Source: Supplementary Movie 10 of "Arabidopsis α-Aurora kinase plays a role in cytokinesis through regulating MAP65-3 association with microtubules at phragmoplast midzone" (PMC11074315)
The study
The authors compare dividing Arabidopsis thaliana cells with normal and reduced α-Aurora function, and follow MAP65-3 and the phragmoplast, the microtubule array that builds the new cell plate between daughter cells.

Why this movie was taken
It is the mutant half of a pair; Movie 9 shows the control (map65-3 plants carrying the same markers). Here the plants are aur1 aur2, a double mutant with weakened α-Aurora. Methods describe live confocal imaging of root meristem cells of 5-day-old seedlings. Three panels: left, MAP65-3-GFP (grey); middle, microtubules labelled with mCherry-TUB6 (grey, marked mCherry-MTs); right, merge with MAP65-3 green and microtubules red. The printed clock runs from -14:00 to 32:20, read as min:s; 140 frames fit one every 20 s. What time zero marks is not stated. No scale bar is visible in the frames supplied.

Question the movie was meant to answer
Where is MAP65-3 relative to the microtubules as an aur1 aur2 cell divides, and how do both change over time?

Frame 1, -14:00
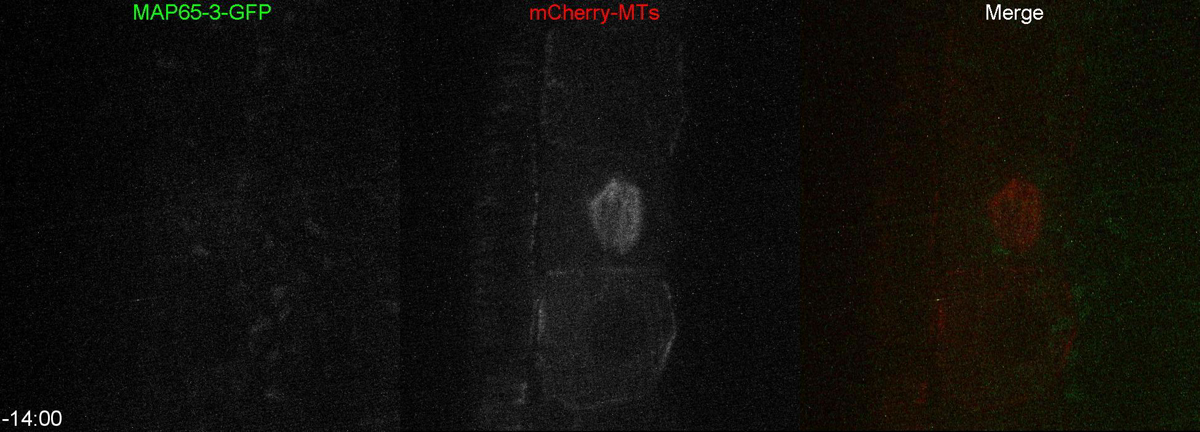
A cell in the root meristem of this aur1 aur2 seedling is entering mitosis, before any cell plate has begun. In plant cytokinesis generally, once chromosomes separate, the microtubules left between them reorganise into a phragmoplast: two opposing sets whose plus ends meet at a midzone, where Golgi-derived vesicles fuse into the cell plate. The array then widens towards the parental walls, gaining microtubules at its edge and losing them behind. MAP65-3 bundles antiparallel microtubules where the two sets overlap, holding the halves together. α-Aurora kinases act on spindle and phragmoplast proteins, so the movie asks where MAP65-3 sits, and how the arrays behave, when that kinase activity is weakened.

At present mCherry-TUB6 forms one compact, tapered array, its long axis running roughly along the cell file. The signal is a lens-shaped shell around a dimmer core, as when microtubules still enclose the nucleus, so this is probably a late prophase or very early prometaphase spindle; without a chromosome or envelope marker I can't say which. No preprophase band is evident beside it. The larger neighbour in the same file keeps its microtubules along the cell edges, as interphase cells do. MAP65-3-GFP shows no clear enrichment on the spindle above a faint, patchy background, so any spindle-bound pool is below what this dim channel resolves.

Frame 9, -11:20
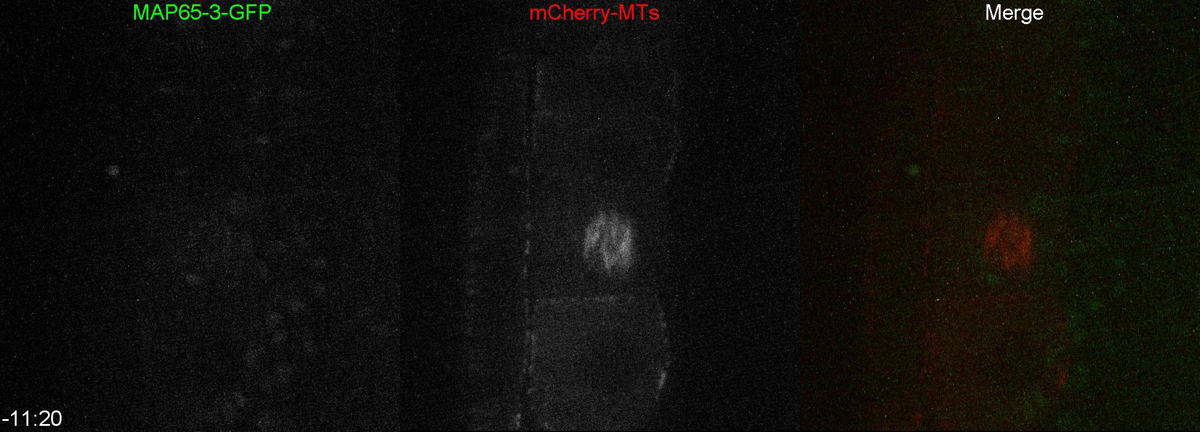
The mitotic cell is reorganising its microtubules from a shell into a fibre-filled spindle. At first mCherry-TUB6 outlines a lens with a dimmer core. From about -13:00 the core fills, and by -11:40 thick, roughly parallel bundles run through it along the cell file, with the array shorter by about 15% and its ends blunter. This fits prometaphase: once the nuclear envelope is gone, microtubules invade the chromosome region and bundle, probably into kinetochore fibres. Some of the filling could come from focal drift, since the neighbour's nuclear shadow also fades as the tissue shifts.

The bundles have not split into two sets, so anaphase hasn't begun. MAP65-3-GFP still shows no enrichment on them, so this bundling proceeds without detectable MAP65-3 accumulation. Nothing here yet separates the mutant from normal spindle assembly.

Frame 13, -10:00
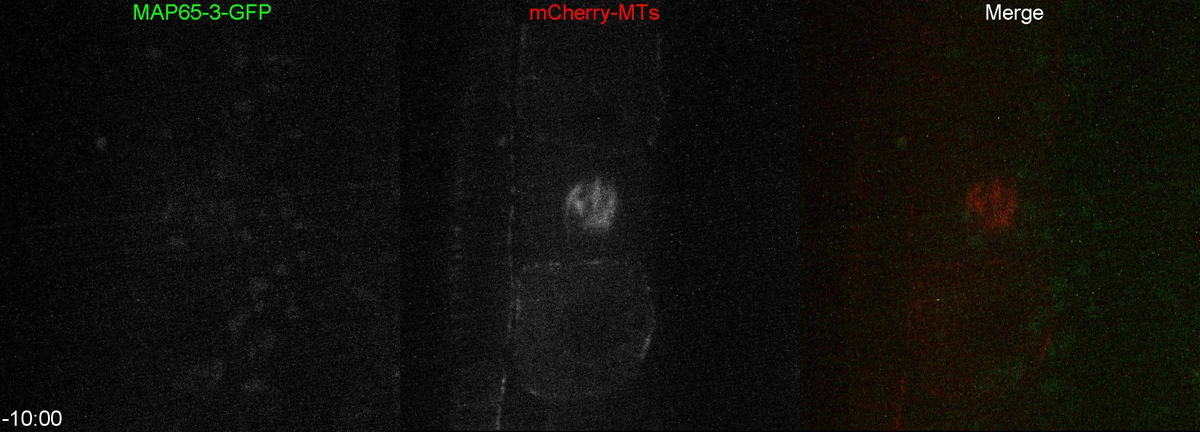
The spindle holds its bundled, undivided state through these 80 seconds, so the cell is still before anaphase, probably in late prometaphase or approaching metaphase. Thick mCherry-TUB6 bundles still run along the cell file, but dark gaps between them shift from frame to frame and a bright knot forms on one flank. Such gaps are where chromosomes would exclude microtubules, so the pattern fits fibres being rearranged as chromosomes are captured and aligned, though without a chromosome marker this is a guess. The array ends slightly shorter and rounder, a change small enough to come from a different optical plane as the root drifts.

The bundles have not parted at the equator, and no phragmoplast has begun. MAP65-3-GFP shows at most a faint diffuse haze around the spindle, barely above background, with no midzone band. That suits a MAP65-3 that is not yet concentrated on antiparallel overlaps, and the weakened α-Aurora has no identifiable effect so far.

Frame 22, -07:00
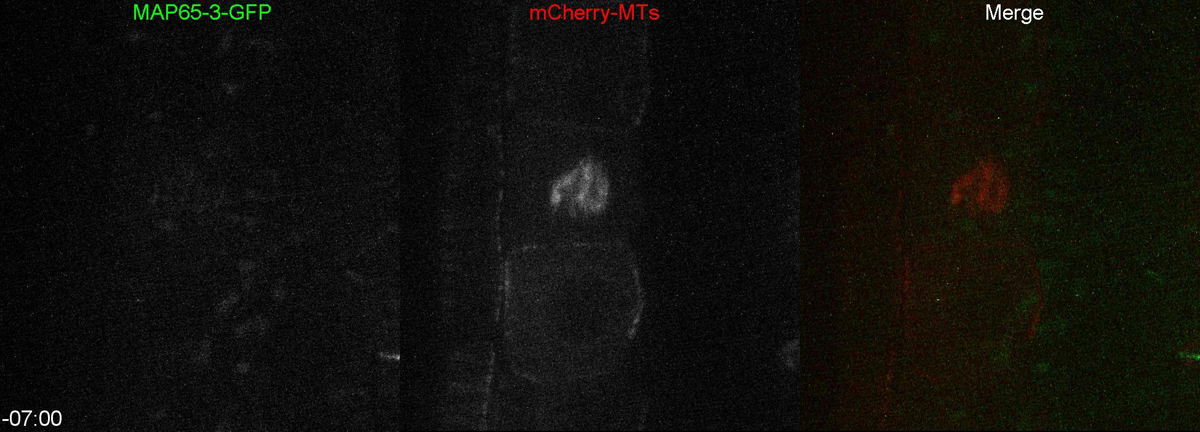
The spindle is becoming lopsided while remaining undivided, so the cell is still before anaphase. From about -09:20 the mCherry-TUB6 bundles draw together at the pole away from the larger neighbour. By -08:00 the array is roughly triangular: narrow at that pole, broad at the other, with one flank bundle slanting outward across a dark gap. The shape lasts to -07:00, so it is more than flicker.

Plant spindles have no centrosomes, and their poles are gathered by motors and cross-linkers, so one pole may simply be focusing ahead of the other. The gap may hold chromosomes not yet aligned. Weakened α-Aurora could contribute, since these kinases work with spindle proteins such as TPX2 and its relative TPXL3, which shapes spindle poles [PMC12012799], but a spindle tilted out of the optical plane would look similar, and one cell can't separate these.

The MAP65-3-GFP haze over the spindle strengthens slightly, with traces of streaks along the slanting flank bundle, but it stays close to background and forms no equatorial band. MAP65-3 may therefore be starting to bind spindle bundles at a level this channel barely resolves.

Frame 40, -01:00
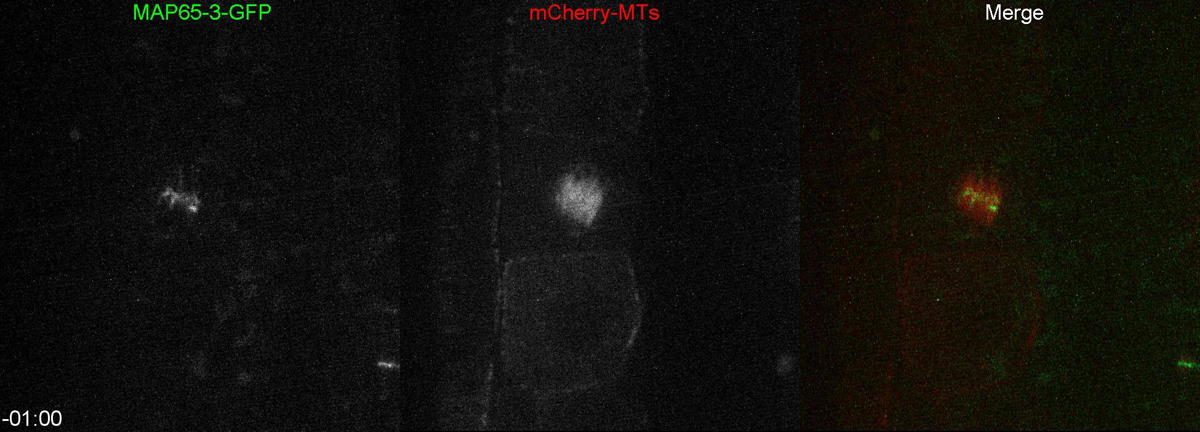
The cell is leaving mitosis and starting to build its phragmoplast, and MAP65-3 first lines the spindle bundles, then gathers at the equator. MAP65-3-GFP streaks become visible on single bundles from about -06:20 and trace several by -05:00, so it binds spindle microtubules before any sign of anaphase. The spindle meanwhile evens out: by -04:00 mCherry-TUB6 shows an oval of separate parallel bundles, so the earlier lopsidedness was temporary, whether from unaligned chromosomes or tilt. From then until about -02:40 the spindle lengthens by roughly 15% and MAP65-3 brightens on its bundles. At -02:00 MAP65-3 concentrates as central patches, and by -01:00 it forms a jagged, oblique band across the middle, with weak streaks toward the pole away from the larger neighbour.

From about -02:40 hazy microtubules fill in between and beside the bundles, and the array collapses into a short, dense mass. In other Arabidopsis cells kinetochore fibres shorten after anaphase onset while midzone microtubules emerge and coalesce [PMC12012799]. Anaphase therefore probably starts between -04:00 and -02:40, though chromosomes are unlabelled. Falling CDK activity may let more MAP65-3 bind antiparallel overlaps. Equatorial recruitment clearly works with weakened α-Aurora. The patchy start is not specific to the mutant, because the control cell in Movie 9 gathers MAP65-3 through similar separate streaks.

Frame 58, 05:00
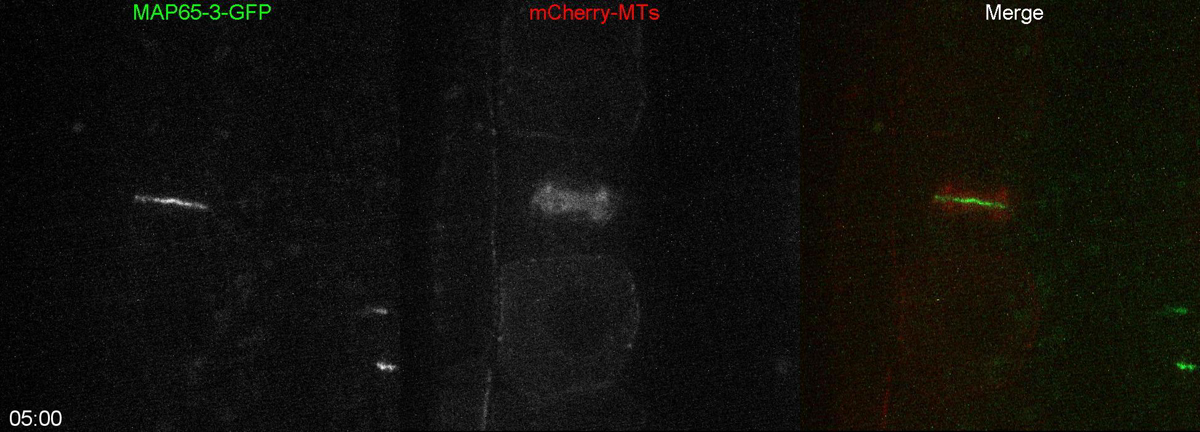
The cell has assembled a disc-shaped phragmoplast and is already widening it toward the side walls. MAP65-3-GFP sharpens from a jagged band at -01:00 into a nearly continuous midline by 01:00. This suggests that scattered antiparallel overlaps have been aligned and trimmed into one plane, where cell-plate vesicles would be delivered. The disc also turns: its midline, oblique by nearly 20° at 00:20, comes within about 8° of square to the file by 05:00, so the phragmoplast is probably being steered toward its cortical division site.

Meanwhile the mCherry-TUB6 array flattens along the division axis and grows about 60% wider. The MAP65-3 line lengthens with it until about 03:40 and then pauses while the microtubule edges creep past it. From 03:00 the microtubules become short in the middle and stay taller at both margins, a dumbbell that anticipates conversion from disc to ring, although the centre is not yet emptier than the margins.

MAP65-3 spans the whole disc and is strongest in the centre, where microtubules still overlap, so nothing yet suggests delayed removal. Midline alignment and early expansion clearly still occur in this mutant cell.

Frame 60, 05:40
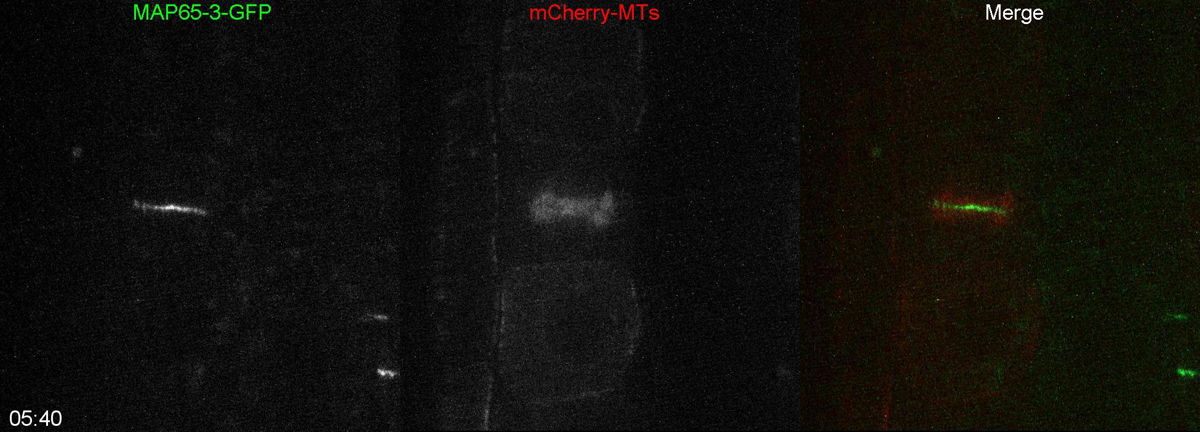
The phragmoplast changes little over these 40 seconds: the MAP65-3-GFP midline does not lengthen, while the mCherry-TUB6 edges creep outward by at most a few percent. The midline has now stayed the same length for about two minutes although the microtubule array kept widening, so new edge microtubules appear before MAP65-3 becomes detectable on them. The whole root shifts slightly, carrying the cell along, and the midline keeps turning toward square with the file.

The mCherry-TUB6 array keeps its dumbbell profile, tall at both margins and short in the middle, and the centre still carries substantial signal. That probably reflects older microtubules losing length from their distal ends while antiparallel overlaps persist at the midline.

MAP65-3 fits this: it remains strongest in the central stretch and fainter toward the margins, where microtubules reach slightly beyond it on one side. The newest edge microtubules may not yet have formed stable overlaps. With central microtubules still present, MAP65-3 there is no evidence of delayed removal in the mutant.

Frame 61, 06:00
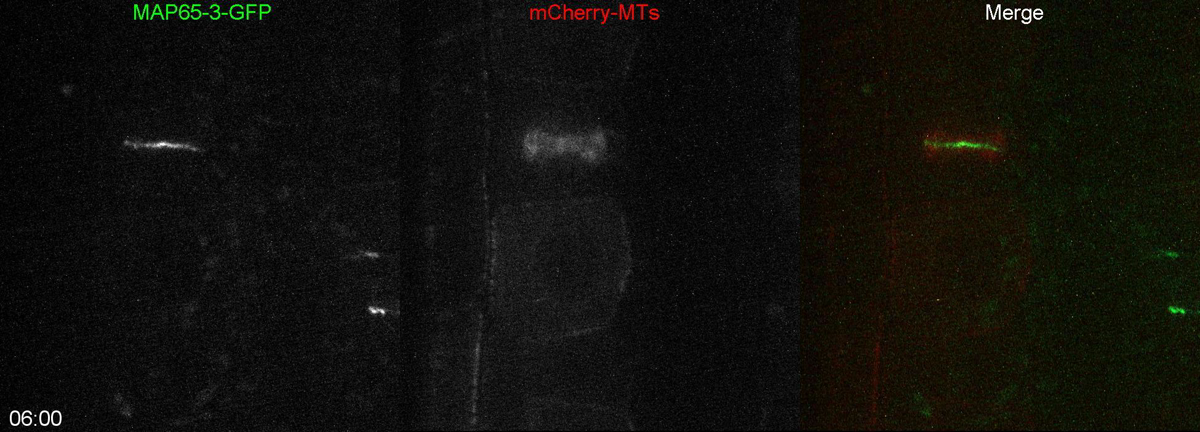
The phragmoplast keeps its form over these 20 seconds while the whole root is displaced, mainly along its axis. The dividing cell, its larger neighbour and two short MAP65-3-GFP lines in an adjacent file all move together. Such a rigid jump suggests root movement or stage repositioning, not nuclear or phragmoplast migration within the cell.

Relative to its own cell, the mCherry-TUB6 array is still taller at both margins than in the centre, and any widening is too small to measure in one step. MAP65-3-GFP still forms one continuous midline, brightest centrally, and the microtubules still reach slightly past it on one side. The antiparallel overlaps therefore probably remain cross-linked across the disc, with no sign of central clearing. The microtubule array as a whole has not stalled, since its edges have crept outward over the past minute; only the MAP65-3 line has kept its length.

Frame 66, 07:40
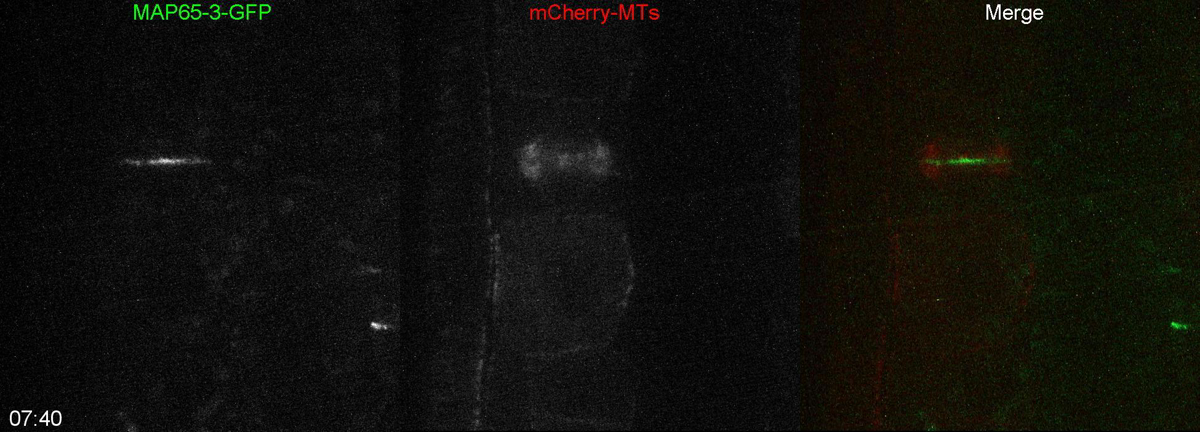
The phragmoplast is starting to convert from disc to ring while it keeps widening. Over these 100 seconds the mCherry-TUB6 array grows by roughly 6%, continuing its steady outward creep, and the MAP65-3-GFP midline lengthens by about 10% after its pause. From about 06:40 the microtubules gather into two tall, dense margins, and by 07:40 the interior between them is clearly dimmer, with only a small residual patch near the middle. This fits new microtubules being added at the leading edge while older ones depolymerise behind it. The midline also finishes levelling, now square to the file, as expected of a plate guided to its division site.

MAP65-3 has not followed the microtubule redistribution. Its line still spans the interior, stays brightest centrally and fades toward the microtubule-rich margins, where it is only about a third as strong. It may be holding the last short overlaps, since the residual patch lies near its peak, or it may be slow to leave as microtubules disappear. In the control cell of Movie 9, at about the same clock time, MAP65-3 is roughly even from centre to margin, so the strong central excess here could reflect weakened α-Aurora, though one cell of each is a small basis.

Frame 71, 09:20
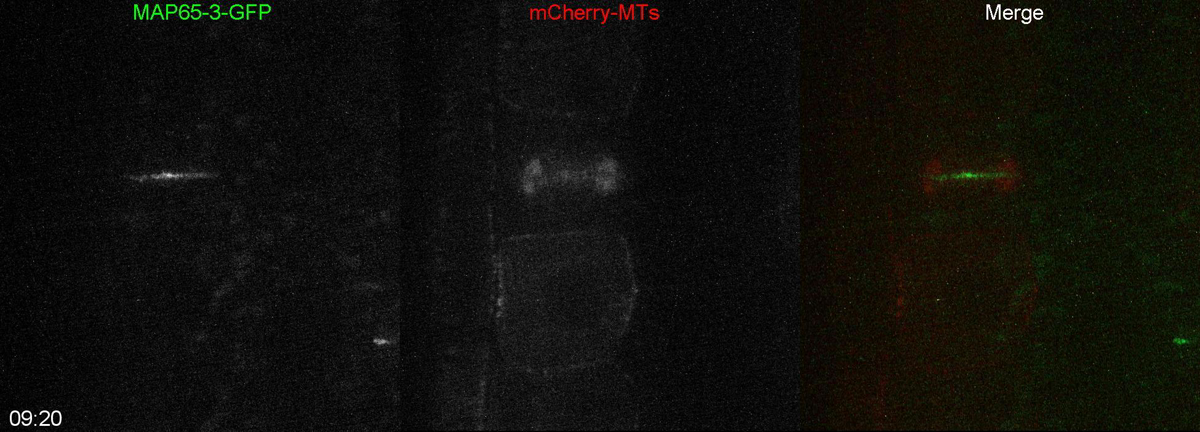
The phragmoplast is completing its change from disc to ring while it keeps widening at an unbroken pace. Its two dense mCherry-TUB6 margins move apart by about 8% over these 100 seconds, and neither has reached a side wall. Between them the microtubule signal falls further, and the small central patch fades to a faint remnant by 09:20. The margins stay bright, so older central microtubules are probably depolymerising; focal drift, which brings the neighbour's cortical microtubules into clearer view, could add to the dimming.

MAP65-3-GFP still forms a continuous line across this depleted interior, brightest near the middle and reaching only weakly into the margins. Its peak is therefore increasingly out of step with microtubule abundance: the central MAP65-3 is about three times the marginal level, whereas the control cell at a similar time has more at the margins than in the centre. Short residual overlaps could still hold it, or it may be leaving microtubules or the young cell plate slowly. Reduced phosphorylation by α-Aurora could favour such retention, since phosphorylation is known to weaken microtubule binding by MAP65 proteins and Aurora phosphorylates the related MAP65-1 [PMC6421500]; the two cells agree with that but do not prove it.

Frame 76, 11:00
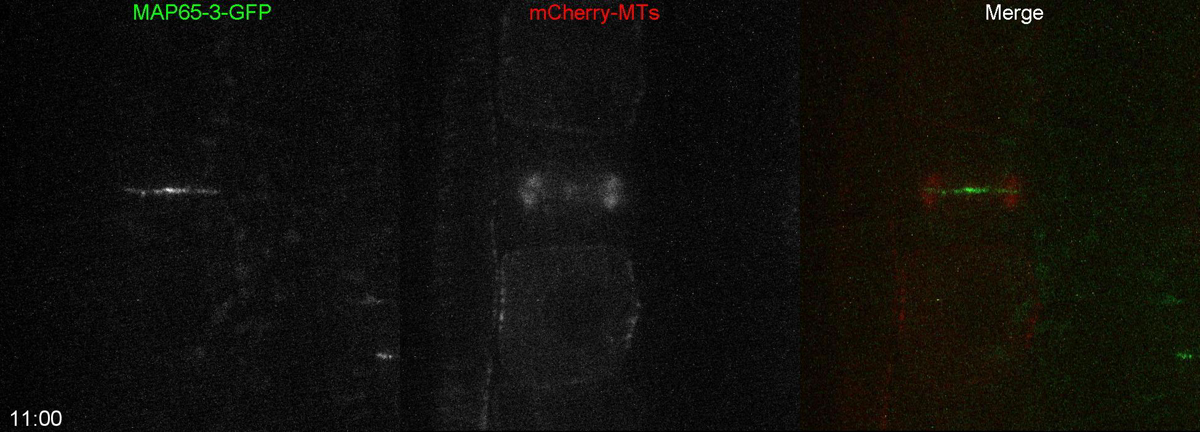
The phragmoplast has settled into its ring form and keeps widening gradually: over these 100 seconds the mCherry-TUB6 margins separate by about 5–7%, and the MAP65-3-GFP line lengthens by a similar amount as its outer stretch brightens. The microtubules have not yet reached the side walls. Each margin now resolves more clearly into two opposing tufts with a dimmer waist at the division plane, as expected for two sets of microtubules meeting at a midzone.

MAP65-3 runs through those waists more visibly by 11:00, with a beaded outer stretch, so newer overlaps at the edge are probably acquiring the cross-linker. Yet its peak remains central. A faint microtubule patch still stands out there against the dimming interior, and it coincides with that peak. MAP65-3 may be stabilising the last central overlaps, or simply occupying microtubules that survive for another reason. In the control cell the central MAP65-3 has by this time fallen to about half the marginal level, so the persistence here fits weakened α-Aurora, while the steady widening shows that expansion is not blocked.

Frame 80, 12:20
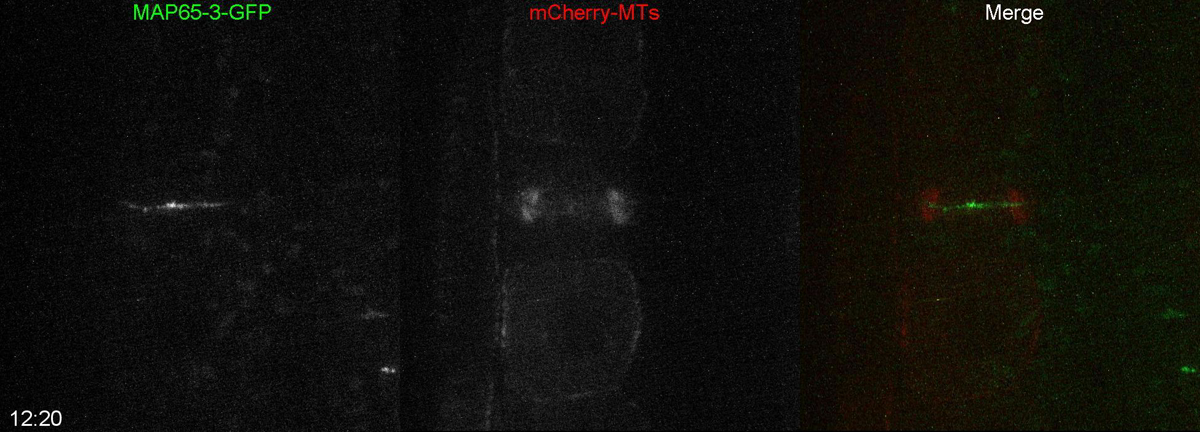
The phragmoplast ring widens steadily. The two mCherry-TUB6 margins move apart by about 7% over these 80 seconds, gradually and toward both side walls. Neither margin has reached its wall. Microtubules are probably still being nucleated and stabilised at the outer edge, and from about 12:00 the margins flare, with the half facing the larger neighbour lying further out. The two opposing sets may be advancing unevenly, although a tilted ring would look similar.

MAP65-3-GFP lengthens by a comparable amount and enters the margins as a thin, beaded line, so it is keeping pace with the newer overlaps. Its central peak persists even as the residual microtubule patch becomes fainter and more diffuse. That weakens the idea that abundant central microtubules hold it there, though a few short overlaps could escape detection. Slow release under weakened α-Aurora is a reasonable reading, since the control cell has lost most of its central MAP65-3 by this time.

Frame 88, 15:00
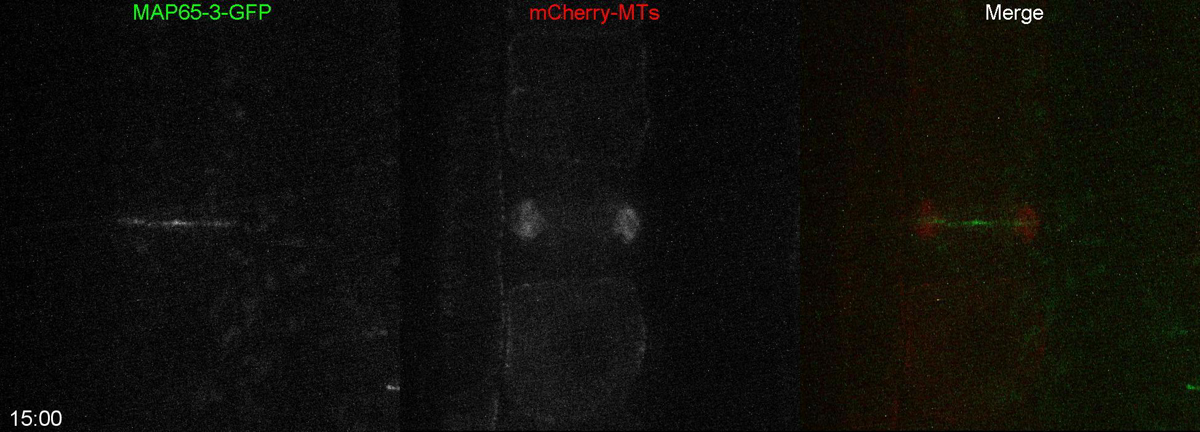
The phragmoplast ring keeps widening and is now close to the side walls, though no contact is resolved. The two mCherry-TUB6 margins separate by about 10% over these 160 seconds. Allowing for slight root drift, both sides advance about equally, so edge growth is steady and balanced. The margins also lose their outward flare and become compact and rounded by 15:00, so the uneven advance of the two sets that I suggested at 12:20 was at most temporary. Meanwhile the central microtubule remnant merges into the dim interior.

MAP65-3-GFP lengthens with the ring and reaches into both margins, but its central peak fades and the line becomes more evenly beaded. This could be the start of its release from older regions; however, a MAP65-3 line in the adjacent file dims too, so bleaching or focus may contribute. MAP65-3 still spans an interior with few detectable microtubules, held perhaps by very short overlaps or by the young cell plate. Its centre is still nearly twice as strong as its margins, whereas the control cell keeps only about a quarter of the marginal level there at the same clock time. Retention due to weakened α-Aurora is therefore plausible, on one cell of each genotype.

